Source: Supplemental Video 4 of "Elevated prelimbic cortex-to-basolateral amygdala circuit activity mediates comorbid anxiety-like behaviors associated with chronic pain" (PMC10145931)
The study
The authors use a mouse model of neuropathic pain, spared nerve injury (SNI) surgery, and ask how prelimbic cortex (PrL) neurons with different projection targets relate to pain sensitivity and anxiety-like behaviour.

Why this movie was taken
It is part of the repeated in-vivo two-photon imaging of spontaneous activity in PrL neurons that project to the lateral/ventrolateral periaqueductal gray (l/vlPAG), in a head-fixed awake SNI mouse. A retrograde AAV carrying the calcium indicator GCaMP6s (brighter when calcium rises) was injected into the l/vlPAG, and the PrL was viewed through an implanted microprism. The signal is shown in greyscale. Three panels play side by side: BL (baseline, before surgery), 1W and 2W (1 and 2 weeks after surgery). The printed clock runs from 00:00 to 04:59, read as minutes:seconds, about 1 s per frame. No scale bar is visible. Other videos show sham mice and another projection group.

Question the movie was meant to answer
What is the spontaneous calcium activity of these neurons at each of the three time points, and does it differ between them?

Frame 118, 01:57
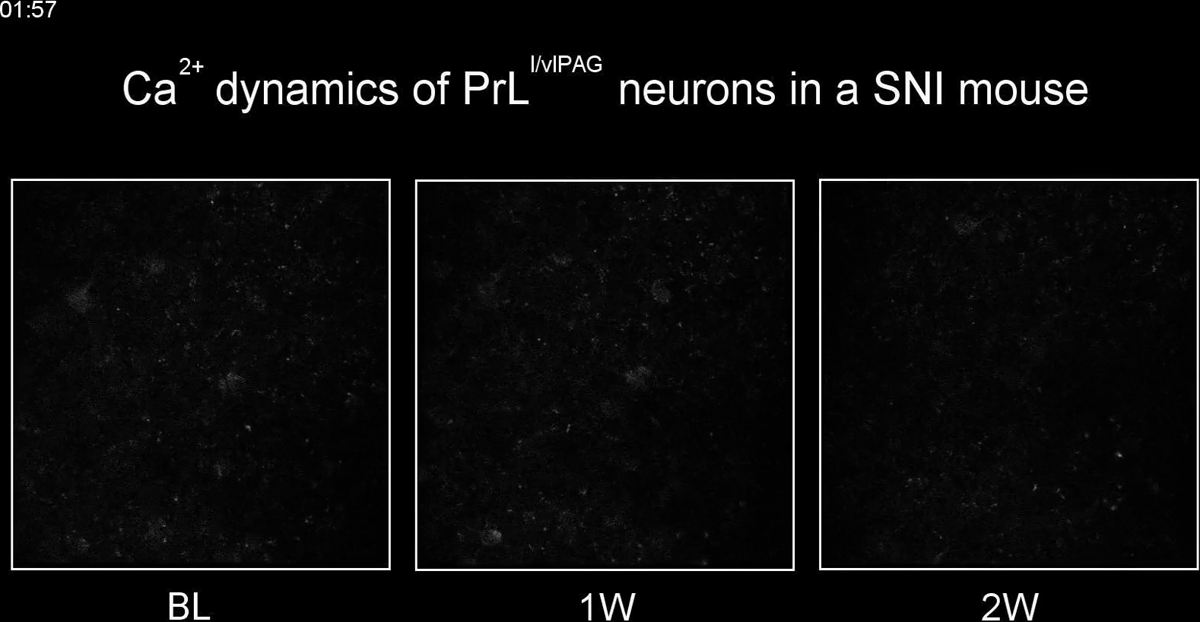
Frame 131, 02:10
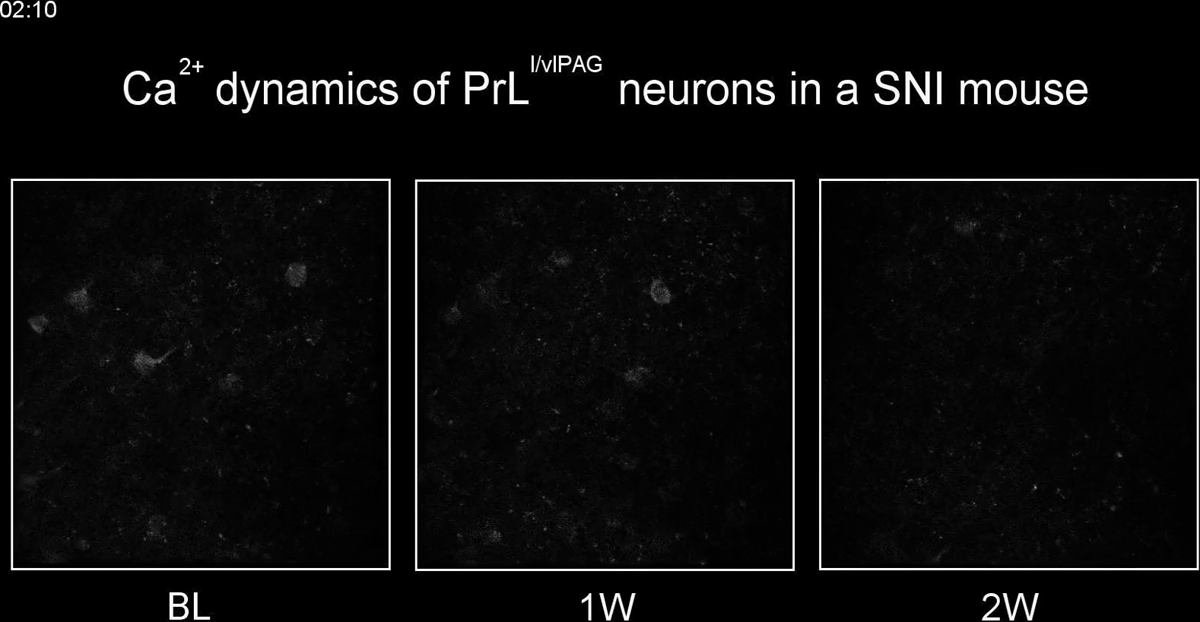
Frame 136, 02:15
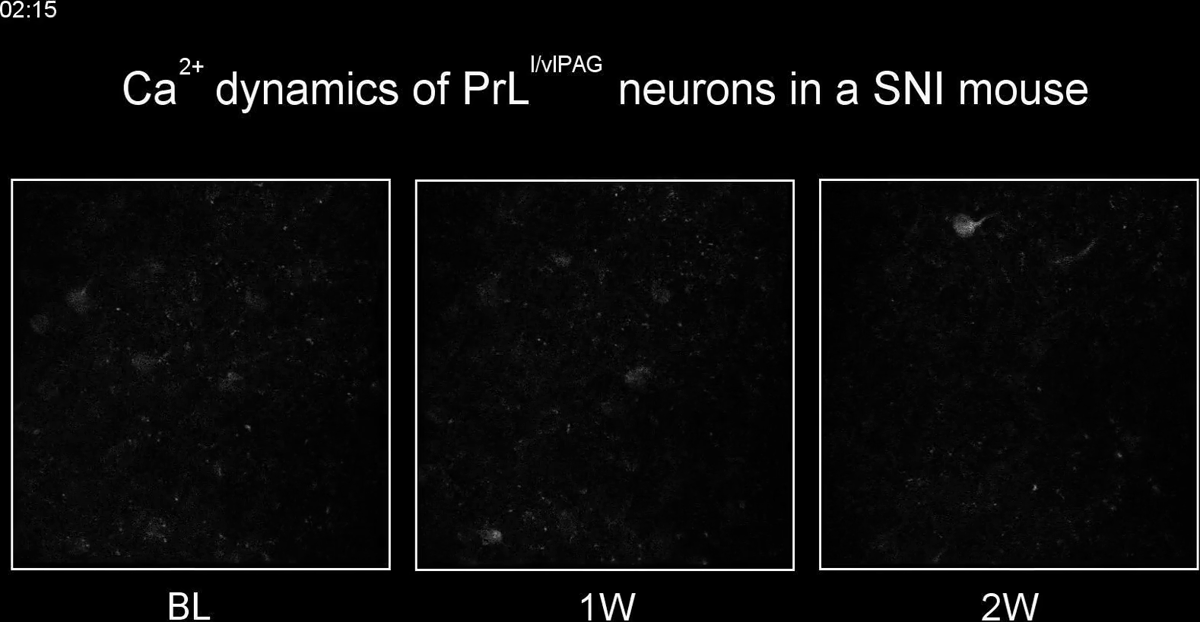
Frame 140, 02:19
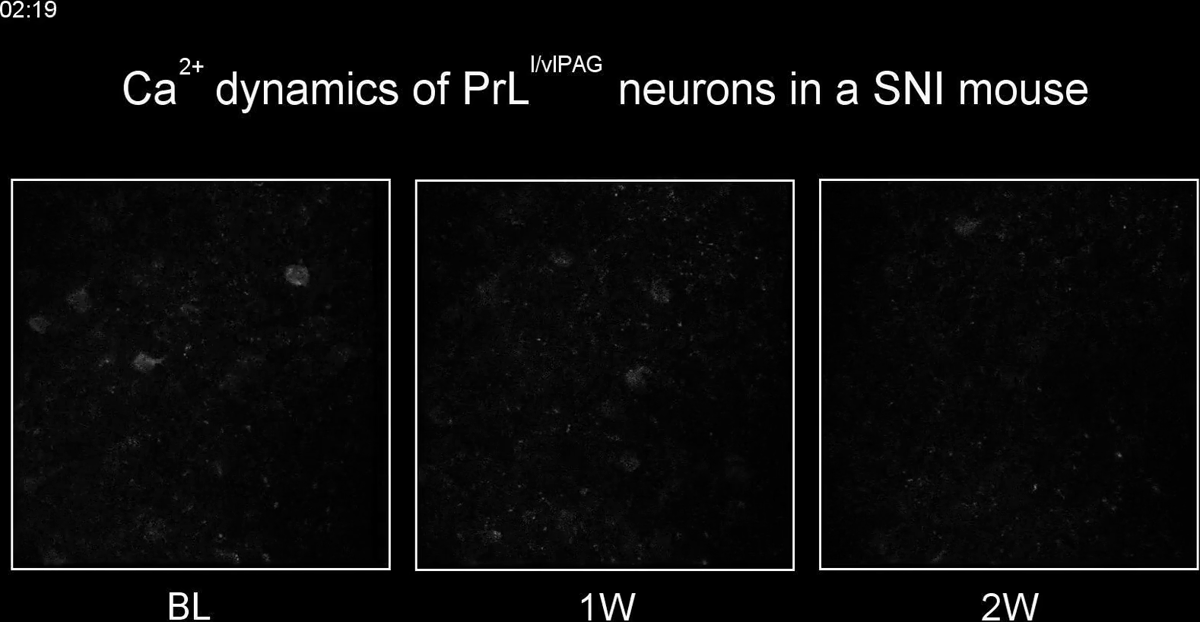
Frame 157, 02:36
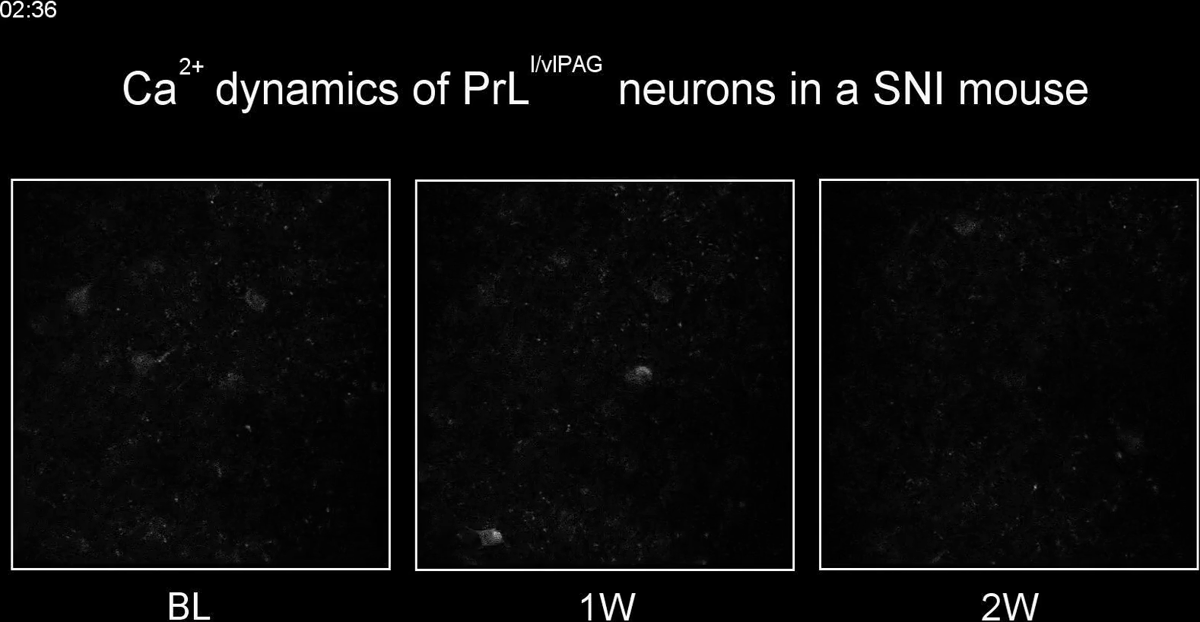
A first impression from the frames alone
The same two neurons may fire together both before injury and one week after. Frames: at BL the lower and right-edge somata brighten together at 01:45, 02:08 and 04:24, at 02:08 and 04:24 with landmark spots still near full strength. At 1W the below-mid-field and right-edge somata appear together at 03:40, 03:53 and 04:00, also in a steady view. Compared within their panels on the contact sheets, the two pairs lie at nearly the same positions, and BL and 1W landmarks align closely, so they are probably the same two cells. The notes treated them as separate pairs. The BL upper-left neuron, a frequent partner at BL, does not obviously join at 1W. Inference: a co-active pair of PAG-projecting neurons may persist across a week and a nerve injury, while losing a third member. Caveats: few events, many possible pairs, and position matching by eye.

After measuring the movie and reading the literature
Same two neurons flash together a week later
In one mouse, two prefrontal neurons that tended to light up in the same second before nerve injury were still among the best-matched pairs one week after it, but this is one pair in one animal, rests on about five shared flashes per session, and resembles lasting cell partnerships already reported in other cortical areas.

The limits come first. This is one pair in one mouse, with five joint events out of eight right-cell events in each of two sessions. The cause cannot be tested: there is no behavioural record, sampling is once per second, no sham pair is comparable, and at two weeks the plane differs. On raw baseline frames the pair fails a best-of-all-pairs test (p=0.09).

Within those limits, the observation holds. Baseline and one-week fields register with a smooth small offset, and a lower soma and a right-edge soma fall where predicted with overlapping shapes, so they are probably the same two PAG-projecting prelimbic neurons. Both brighten in the frames the reader named, weakly for the lower cell at 01:45, and in several others. Their correlation is about 0.5 in both sessions and exists only at zero lag.

The serious rival is focus. The baseline recording contains depth excursions that create its strongest raw correlations, and two joint events come just before them. Landmark texture, over the field or near the cells, predicts the excursion cells well but not this pair. Once excursions are excluded or regressed out, the pair passes the best-of-all-pairs test at baseline (p=0.004 to 0.037), including with both episodes deleted. At one week it passes in every version (p=0.003 to 0.008). Automatic detection ranked it first of 45 in both sessions. Still, dropping the five largest joint frames cuts the one-week correlation to 0.13, and a very brief jump near the texture-poor right edge is not excluded.

Shared input or a shared arousal state is the natural reading, but it is inferred. The supposed third member, the upper-left neuron, is less correlated at one week (0.42 to 0.20 with the right cell) yet much dimmer, so loss and poor visibility cannot be told apart.

It does not generalise here. None of three other movies shows a convincing persistent pair of somata; the sham PAG and injured BLA mice show no significant preservation, and the sham BLA cluster examined appears to be one neuron with its processes. Within this mouse, pairs containing neither cell agree only weakly across sessions (0.29).

The paper reports per-cell decreases; in the figures, text and supplement passages examined I found no co-activity analysis. Stable correlated cores are known in auditory cortex and visual cortex. What remains new is one example in injury-spanning prelimbic cells: a believable single case, with no evidence that injury matters.

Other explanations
1. Brief axial movement brings both cells into focus (about 13%). For: mostly one-frame transients (R at BL keeps 0.02 of its peak one second later); BL f129/130 and f265 directly precede depth excursions; f130 is off-plane (lower band z -7.6). Against: landmarks are normal or nearly so at f106, 113, 129, 265, 234, 241; full-field texture predicts neither cell (r2 about 0) and nor does texture within 75 px of them (r2 -0.02/-0.03), while the same tests find excursion cells UR and midL (0.69-0.85); correlation persists (0.44) with both excursions deleted. A very brief jump in the texture-poor area near R is not excluded. Other cells also mostly decay to 0.1-0.4 in a second.

2. Chance, selection of the best pair (about 10%). For: few events; BL raw p=0.09. Against: other max-statistic versions p 0.003-0.037 in each session.

3. Different cells at similar positions (about 3%): against, checks.

4. Row-band scan jerk or whole-frame brightness (about 2%): in-band shifts at most about 0.35 px; random same-row ROIs reach at most 0.25.

5. Parts of one neuron, as in the sham BLA movie: unlikely, two somata without a visible joining process.

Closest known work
PMC6968873 (opened), nearest: two-photon GCaMP6s, spontaneous activity of the same auditory-cortex cells in awake mice over 2-4 weeks; correlations drift but a small stable core keeps strong mutual correlation. Same: spontaneous pairwise persistence, same indicator. Left as new: PAG-projecting prelimbic cells, spanning nerve injury, and only one pair.

PMC8376248 (opened): layer 2/3 visual cortex, over 50% of ensembles stable, about 68% of their neurons preserved for weeks; circular-shift coactivation test. Differs in area, layer, no injury.

PMC9908980 (abstract only): SNI produces synchrony in DRG and S1; gain of synchrony, not preservation of a pair.

PMC10923947 (abstract only): persistently active mPFC ensemble with stable task tuning; not spontaneous pairs.

Searches 22, 29, 30 returned no report of pair persistence in PAG-projecting PrL cells across SNI.

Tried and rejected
2W: L has no transient (max 2.6 MAD) and R's exact place none (4.7). A 9.7-MAD value 8 px from R at f12 is only 1.5 grey levels with no soma visible, so 2W is untestable.

Other movies, correlation-pattern preservation: sham PAG BL-1W 0.14 (p=0.18), 1W-2W 0.19 (0.05), BL-2W 0.10 (0.16); SNI BLA -0.03 (0.57), 0.04 (0.43), -0.15 (0.80); sham BLA 0.16 (0.03), 0.13 (0.05), 0.45 (<0.001). The last is led by a cluster that event images show as one neuron with processes; a second sham BLA pair (r=0.61-0.70 in all sessions) was not resolved as cells or processes. Main movie 1W-2W 0.23 (p=0.19).

The strongest raw BL pair (midL-UR, 0.87) is mostly a focal excursion.

Rejected: 'best pair of all' in raw BL (rank 4-5 of 66).

My first reading that UL simply stays a member: withdrawn; weakened or hidden.

